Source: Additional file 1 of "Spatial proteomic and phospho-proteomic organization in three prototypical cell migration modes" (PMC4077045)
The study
The authors plate NIH 3T3 mouse fibroblasts on filters with 3 µm pores, which let pseudopods through but hold back the cell body, and compare proteins of the two parts under different migration cues.

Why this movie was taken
It is part of the calibration of the assay. Serum-starved cells, labelled with CellTracker green, were plated on top and left to attach for 1 h; imaging then began, as growth factors were added where used. The filter is opaque, so an inverted microscope (10× objective) records only fluorescence at the lower surface. Left column, directional cues: PDGF or LPA in the bottom chamber only, or fibronectin (FN) coated on the bottom surface only. Right column, uniform controls: PDGF or LPA in both chambers, or FN on both surfaces without growth factor. Filters in the PDGF and LPA panels have FN on both surfaces. One frame per 5 min; printed clock 00:00 to 02:40 (h:min). Scale bar 50 µm.

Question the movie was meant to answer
How does the fluorescent signal at the lower filter surface change over time in each condition?

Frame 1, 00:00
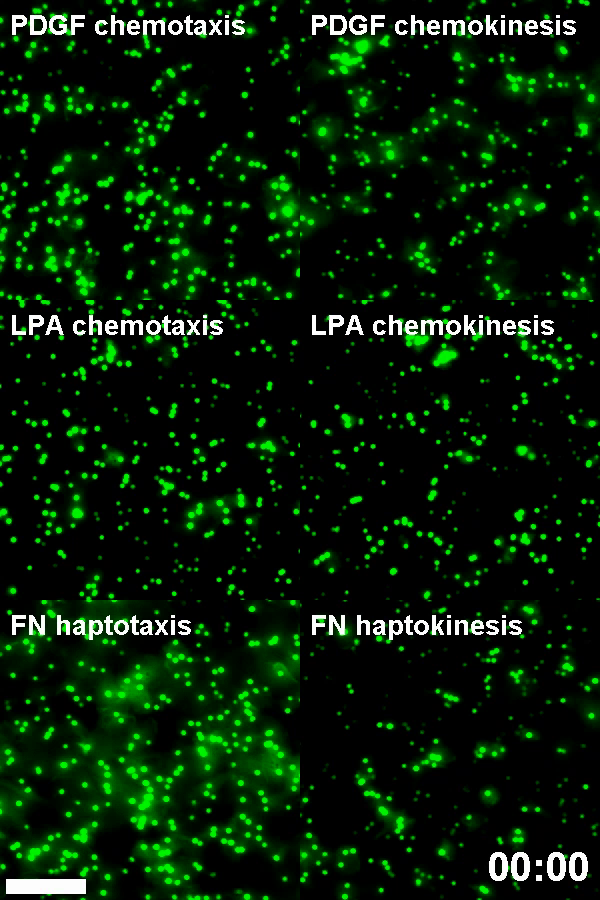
Each fibroblast is attached to the hidden upper surface, with pores beneath it that are too narrow for the cell body to pass readily but wide enough for pseudopods. Actin polymerisation pushes a protrusion into a pore, and if integrins grip fibronectin beyond it, the tip can spread as a lamella. CellTracker fills the cytoplasm, so it reports where cell material is, not signalling. The experiment asks whether a cue below draws more protrusion through than the same cue on both sides. From other work, PDGF acts through its receptor tyrosine kinase, largely via PI3K and Rac; LPA through G-protein-coupled receptors, including Rho signalling; and fibronectin through integrins.

At the start, cells in all six conditions already light up many pores as compact round spots, some in clusters that probably lie under single cells. Most are probably protrusions that entered during attachment, which would mean that entry needs no added growth factor; but an open pore under a labelled cell could also pass some light, so a spot alone does not prove entry. Wider, softer sheets between spots, probably lamellae on the underside, are already extensive in FN haptotaxis, patchy in both PDGF panels and scarce with LPA and in FN haptokinesis. The haptotaxis cells probably had a head start, because their fibronectin cue was present throughout attachment while growth factors are only now arriving. Uneven cell density, or glow from cells above, could contribute to these starting differences.

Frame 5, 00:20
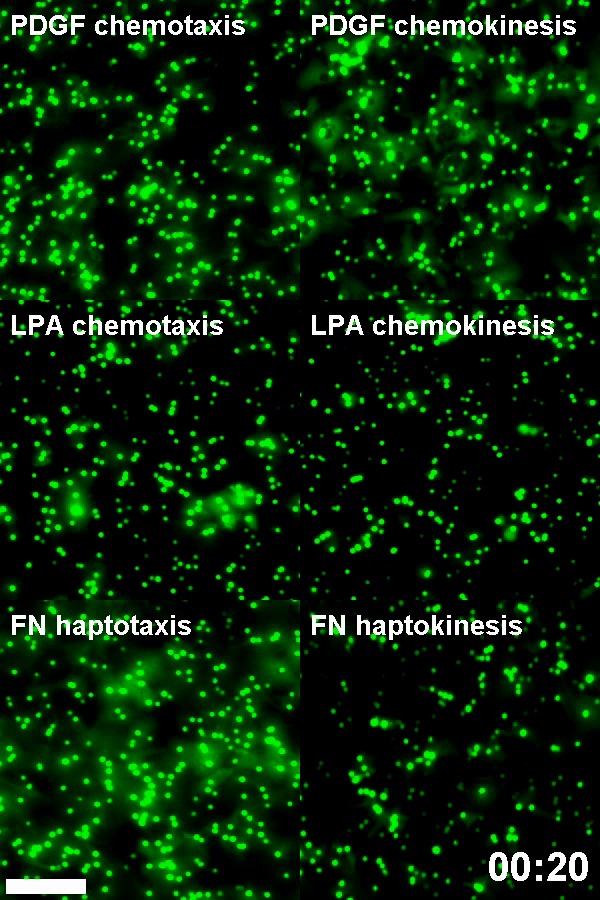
The fibroblasts given PDGF are turning pore-filling protrusions into spread lamellae, and a gradient is not needed to start this. Sheets between the pores grow about equally with PDGF below, from roughly an eighth to a third of the field, and with uniform PDGF, from a sixth to a third. The form differs: uniform-PDGF sheets are sharply outlined from 5 to 10 min and link many pores by 20 min, while sheets with PDGF below are fainter and more diffuse. This speed fits PI3K-Rac-driven actin assembly from existing cytoplasm rather than new gene expression. Under one uniform-PDGF cell a ring about 20 µm across appears at 00:05, gives way to a bright spot at 00:10, and a ring is back at 00:20. These may be circular ruffles, which close inward and in an NIH 3T3 line cover most of the cell 10 to 20 min after PDGF [PMC4289068].

With LPA below only, the response is mainly local: two pore clusters broaden into patches, one early and the larger mostly by 15 to 20 min. Uniform LPA and FN haptokinesis change little, so a lit pore does not ensure spreading beyond it. FN haptotaxis keeps its broad sheets and brightens slightly, consistent with a head start.

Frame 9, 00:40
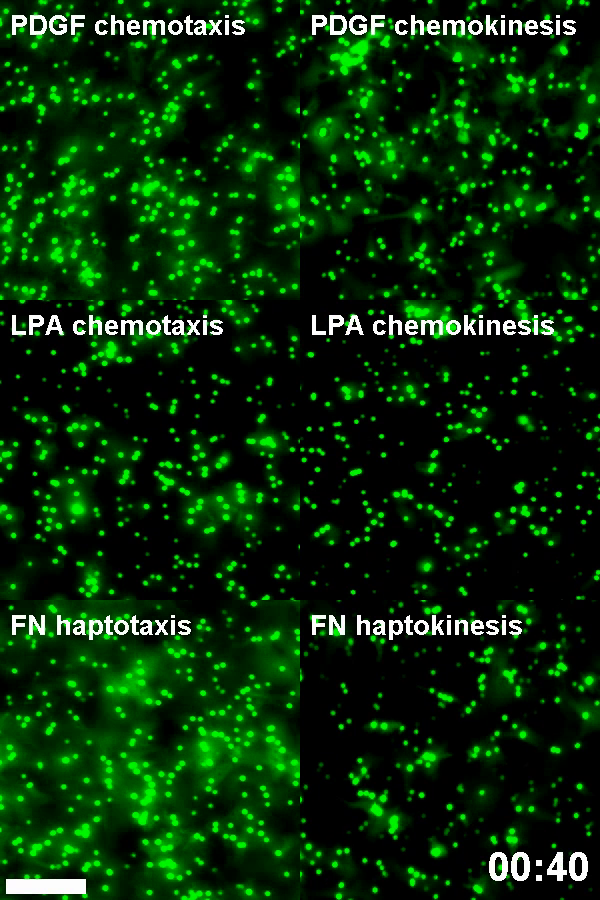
The two PDGF responses are now diverging. With PDGF only below, the fibroblasts keep extending material along the underside: the faint sheets between pores merge into a broader haze and the signal rises by about a third. With PDGF on both sides, the first burst pauses: the signal dips by under a tenth at 00:30 and has nearly recovered by 00:40. The ring near the centre closes to a narrow bright strip at 00:25 and is gone by 00:30, as circular ruffles do, while elongated lamellae elsewhere persist. The uniform-PDGF cells therefore lose their ring-like ruffling but keep most of their spread. Receptor internalisation or adaptation could halt further growth, while a cue from below probably biases continued protrusion toward that side; this movie cannot test either.

With LPA below, the large bright patch disperses into a fainter, more diffuse area, so the protrusion probably flattened or partly withdrew, while haloes appear around other pore clusters, so total coverage still grows. Uniform-LPA cells make only small lamellae; one flares at 00:35 and has largely shrunk by 00:40, showing extension without stable hold. FN haptotaxis sheets brighten by about a quarter, and a few FN haptokinesis clusters begin fanning out, so fibronectin alone permits limited spreading.

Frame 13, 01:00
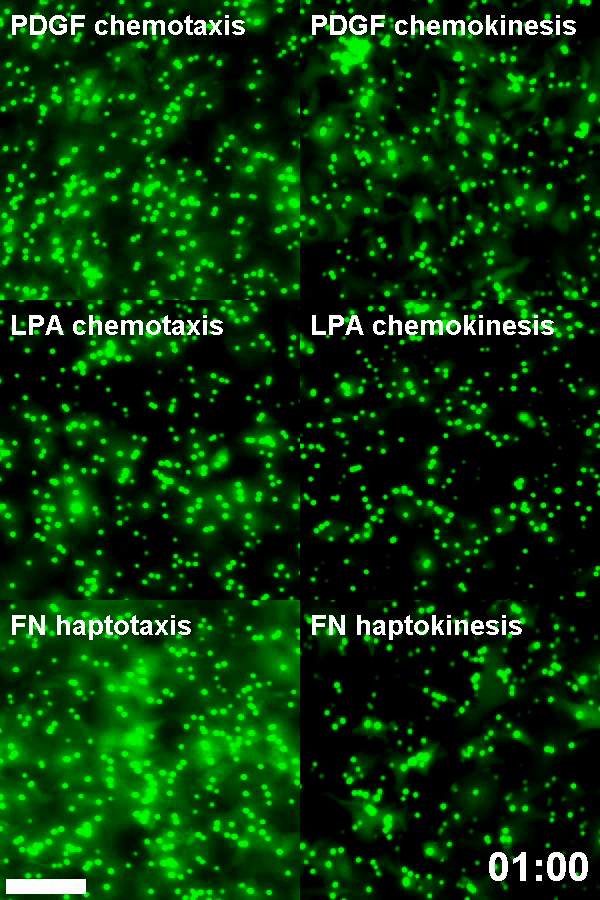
Fibronectin is now driving the clearest growth, with no growth factor added. In FN haptotaxis, the fibroblasts keep moving cytoplasm to the coated underside: the signal rises by about a third, and a central group brightens abruptly in the last 5 min. Part of the general rise could be out-of-focus light, but the sudden local gain suggests real spreading. In FN haptokinesis, several pore clusters fan into angular lamellae, and one sends out a pointed process by about 00:50 that broadens by 01:00. The corners probably mark integrin adhesions, with contractile edges pulled between them. This takes tens of minutes, against 5 to 10 for PDGF, so fibronectin on both sides slows or limits underside spreading but does not prevent it.

The growth-factor cells are gaining too. With PDGF below, the haze between pores brightens by about a quarter and enters darker gaps, and a feathery sheet spreads suddenly under one pore cluster at 00:50, dims slightly and stays. Uniform-PDGF cells remodel curved, narrow lamellae and resume a slow net gain, so their response paused rather than ended. With LPA below, sheets nearly double their coverage, from about a fifth to over a third of the field, as haloes around many pore clusters widen. Uniform-LPA cells are still mostly isolated spots, though small sheets begin to appear.

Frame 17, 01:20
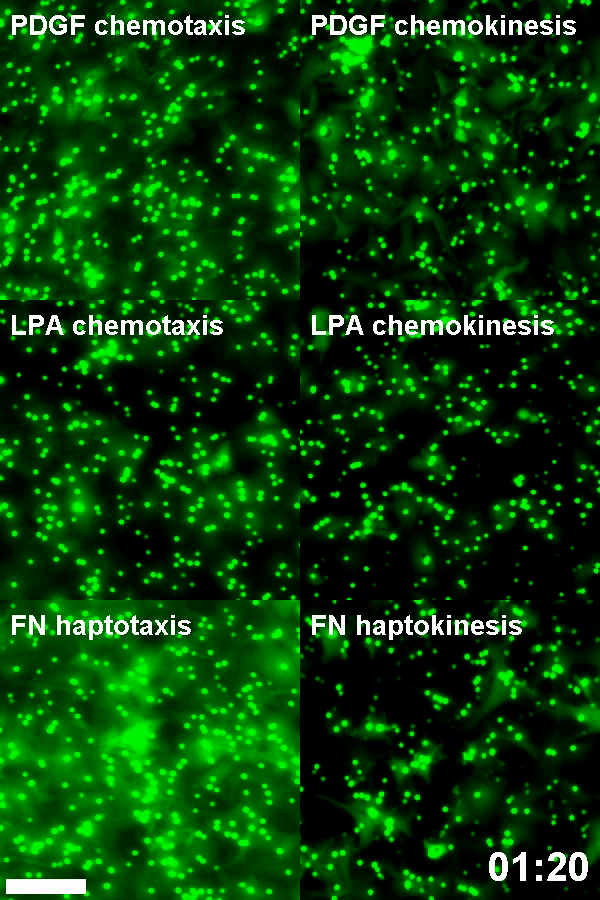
The fibroblasts are adding to underside protrusions in every condition, and those in uniform LPA are now clearly spreading. Around several of their pore clusters, small lamellae appear or widen; one near the centre extends from about 01:10, reaches furthest at 01:15 and has begun to draw in by 01:20. Their signal is up by nearly a third in 20 min. This is much slower than the PDGF response, so LPA on both sides delays or limits spreading without blocking it. Rho-driven contractility may restrain Rac-driven extension, but fibronectin on both surfaces could also explain such late growth. With LPA below, the haloes keep extending and sheets now cover about half the field.

In FN haptokinesis, the angular lamellae persist and enlarge, with star-like and triangular outlines, which supports the idea of anchored corners with tension between them. FN haptotaxis cells gain further material, mainly in the central group, though the rise is slowing. With PDGF below, thin sheets extend into some of the darker gaps, making the haze more even and somewhat brighter. Uniform-PDGF cells keep reshaping their curved lamellae and also gain slowly, so extension still outpaces retraction.

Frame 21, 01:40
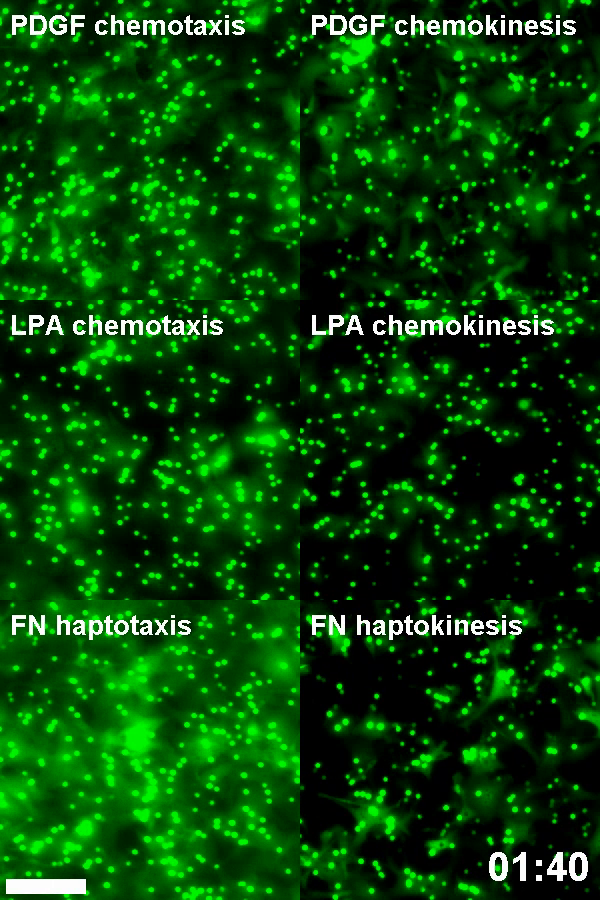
The two LPA responses are now separating. With LPA only below, the fibroblasts steadily add material to the underside, raising the signal by more than a quarter: haloes around several pore clusters widen and brighten, and one group merges into a larger patch. In uniform LPA, gain and loss nearly balance. The lamella near the centre draws in its side extension by 01:40, while a pore cluster above it fills a thick patch that roughly doubles in area by 01:30 to 01:35. Spreading with uniform LPA is therefore slow and locally reversible, but as a whole it is not lost. A cue from below may help stabilise or recruit protrusions, perhaps against Rho-driven contractility, though signalling is not visible here.

In FN haptokinesis, extension and retraction occur side by side. One star-shaped protrusion loses sheet between its arms, leaving thin spikes, probably where adhesions still hold. A larger triangular one brightens at its body while its trailing process thins by 01:40, suggesting cytoplasm is drawn inward. Nearby, another cluster broadens.

FN haptotaxis sheets hold near their earlier level, and both PDGF responses gain only slightly, so those three are close to a plateau.

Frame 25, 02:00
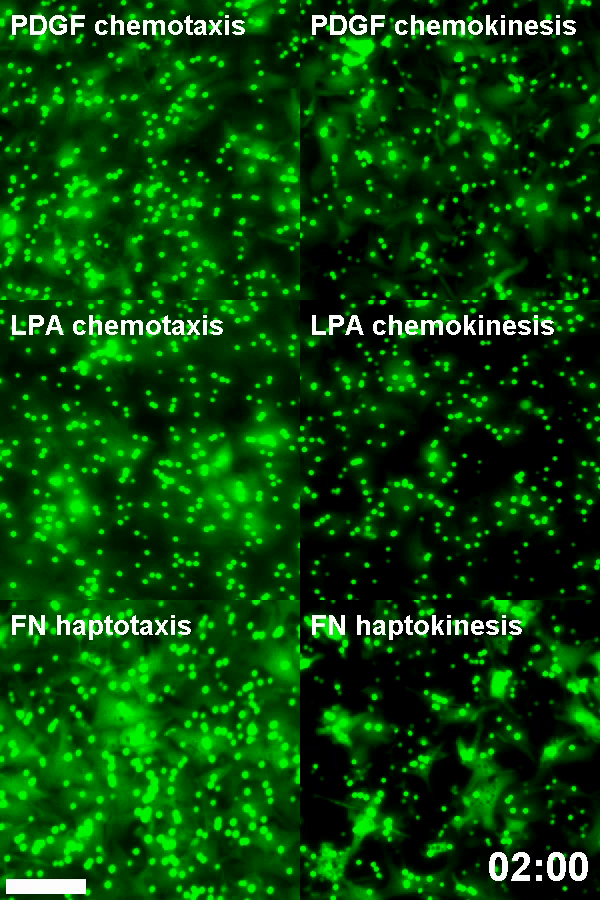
In FN haptokinesis, the fibroblasts are now spreading more widely, so fibronectin on both surfaces delays underside growth without capping it. Near the centre, a faint sheet fills with cytoplasm by 01:50 and becomes a many-cornered lamella tens of micrometres across. Toward the left, a pore cluster that had stayed compact throws out a bright, ragged protrusion only between 01:55 and 02:00, and cells along the right side widen too. Such staggered onsets suggest each cell needs its own foothold, probably integrin adhesions, before actin-driven extension can hold. The triangular protrusion instead loses its trailing process and thickens into a compact block, probably by contraction after its adhesions released.

With LPA below, signal rises by about a quarter again: one group spreads into a wider patch and the haze strengthens across the whole field, gaps included. In uniform LPA, total signal rises only slightly, but the lamella near the centre re-extends from about 01:50 and roughly doubles its area. With PDGF, sheets remodel without clear net gain.

FN haptotaxis abruptly shows sharper streaks, larger pore spots and a weaker glow over the whole field at 01:50. A focus shift is the likely cause, so this step is not a retraction; the central group stays as prominent above its surroundings as before.

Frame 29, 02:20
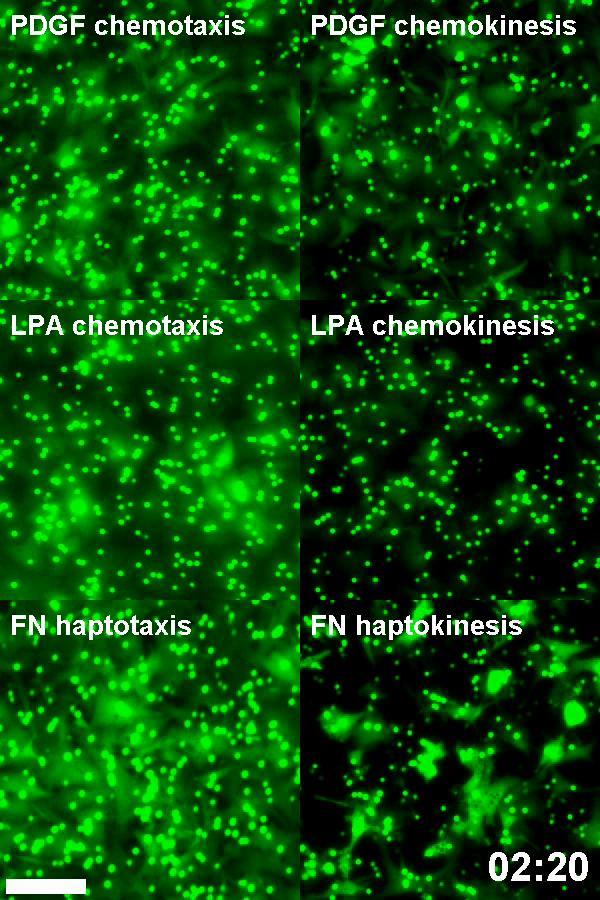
In FN haptokinesis, some fibroblasts are now gathering underside cytoplasm into thick, compact masses, while others withdraw it, so the overall rise stops at about 02:15. At the right side, a spread protrusion draws in to a bright elongated body by 02:05, then rounds up by 02:15. Left of the many-cornered lamella, a pore cluster with a small pointed sheet swells from 02:15 into a thick, lobed mass by 02:20. Actomyosin contraction after adhesions release could explain the rounding. The quick lobed gain looks more like cytoplasm pushed through pores, perhaps by pressure from contraction above, though the hidden upper side prevents a test.

The many-cornered lamella persists but loses the thin process reaching toward its neighbours, while clusters near the lower left lose sheet, so spreading remains reversible.

With LPA below, the right-hand patch brightens around 02:05 and then holds while the haze around it keeps rising, adding about a fifth to the signal. In uniform LPA, the central lamella thickens further until 02:15, the patch above it thins, and the total creeps up. PDGF below also gains about a tenth, while uniform PDGF and FN haptotaxis change little, though the central haptotaxis group dims.

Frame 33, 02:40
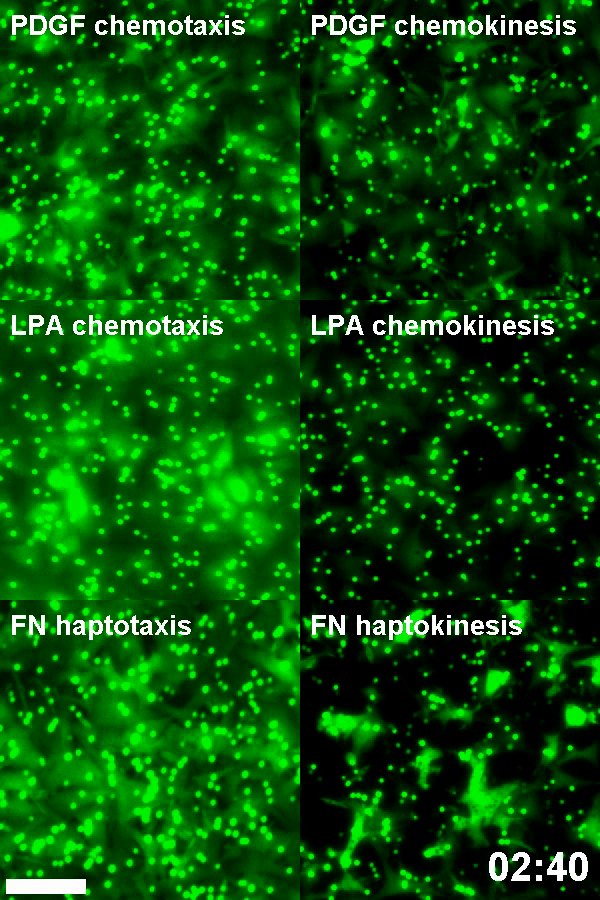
In FN haptokinesis, the fibroblasts are still redistributing underside cytoplasm rather than gaining it. The many-cornered lamella concentrates material into a thick, bright column along one side, while its sheet narrows. The lobed mass beside it, which had appeared within 10 min, thins mostly by 02:30 into a ragged remnant; such rapid reversal would suit cytoplasm pushed through pores without firm adhesion, though that remains a guess. The rounded body at the right side becomes blockier but does not respread, while the leftmost patch thickens and widens.

With LPA below, accumulation is still under way: the signal gains another fifth and reaches the FN haptotaxis level. One group toward the lower left swells into a bright, elongated patch, mostly in the last 10 min, but the haze also rises across the whole field. Uniform-LPA cells add only a little. This strengthens the case that a cue below favours underside accumulation, although out-of-focus light from thickening material may inflate the haze.

In FN haptotaxis, an upper-central patch flares at 02:25 and fades by 02:35, so its broad plateau hides local turnover. Uniform-PDGF cells mainly remodel, while PDGF below still gains slightly, most clearly in one group toward the lower left; the thick mass at the left edge roughly holds its size.

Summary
Fibroblasts push actin-driven protrusions through pores and, if adhesion holds, spread lamellae on the underside. Many pores were already lit at 00:00 in every condition, while sheets beyond them grew later, so entry and spreading are probably separable steps. With fibronectin only below, cells already had broad underside sheets, probably a head start from attachment; signal doubled by about 01:20, then roughly held, with local turnover. With uniform PDGF, sheets spread within 5–20 min, paused until about 00:40, gained slowly to about 01:40, then levelled. With PDGF only below, the same early spreading continued, quickly to 01:20 and slowly afterwards, to about three times the start. With LPA only below, cells added material throughout, more quickly after 00:40, to over six times the start and still rising at 02:40. Uniform-LPA cells hardly spread before 00:40, then gained slowly; single lamellae came and went, but the total did not fall back. With fibronectin on both surfaces, angular lamellae appeared from about 00:40–01:00, widened by 02:00, then partly gathered into thick masses. Adhesion, contraction and receptor adaptation are plausible controls, but CellTracker shows only cytoplasm.

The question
The movie answers this as time courses for single fields. Mean lower-surface signal, on the movie's display scale, rises over 02:40 about 3.1-fold with PDGF below against 2.1-fold uniform; 6.5-fold with LPA below against 2.6-fold uniform; and 2.1-fold with FN below against 3.7-fold for FN on both sides, which starts four times lower. The timing differs: FN haptotaxis starts highest and plateaus from 01:20; PDGF below rises fast and then slows; LPA below starts low and climbs to the end; uniform PDGF makes most of its gain by 00:20; uniform LPA and FN haptokinesis rise late. By 02:40 each directional field is about two to three times brighter than its uniform control, so a cue below favours underside accumulation, though uniform cues still cause protrusion. Much of the late gain with LPA or PDGF below is a field-wide haze, which may mix thin sheets with out-of-focus light. Differing cell density, saturated pores and the focus shift in FN haptotaxis at 01:50 limit intensity comparisons.

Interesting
1. Uniform PDGF triggers fast spreading with ring-like structures that form and close between 00:05 and 00:30, after which growth pauses. The rings fit circular ruffles, which peak 10–20 min after PDGF in an NIH 3T3 line [PMC4289068], and the pause could be receptor adaptation. The early burst is fairly certain, its cause is not. Test: image a PI3K-product reporter and F-actin, and block receptor endocytosis.

2. Thick masses appear in FN haptokinesis (01:50–02:40) and at the left edge in PDGF chemotaxis (growing from about 00:55 to 02:20). They could be contracted lamellae or cell bodies squeezing through, which would contaminate a pseudopod fraction. The masses are clear; body passage is speculative. Test: label nuclei and image both surfaces confocally, with and without a myosin inhibitor.

3. LPA below gives the largest and most sustained gain, while uniform LPA gives a slow, small one with reversible lamellae. Direction may stabilise or recruit protrusions against Rho-driven contraction. The contrast is clear in these two fields but unreplicated. Test: replicate with matched density, inhibit ROCK in both conditions, and track protrusion lifetime with an adhesion marker.

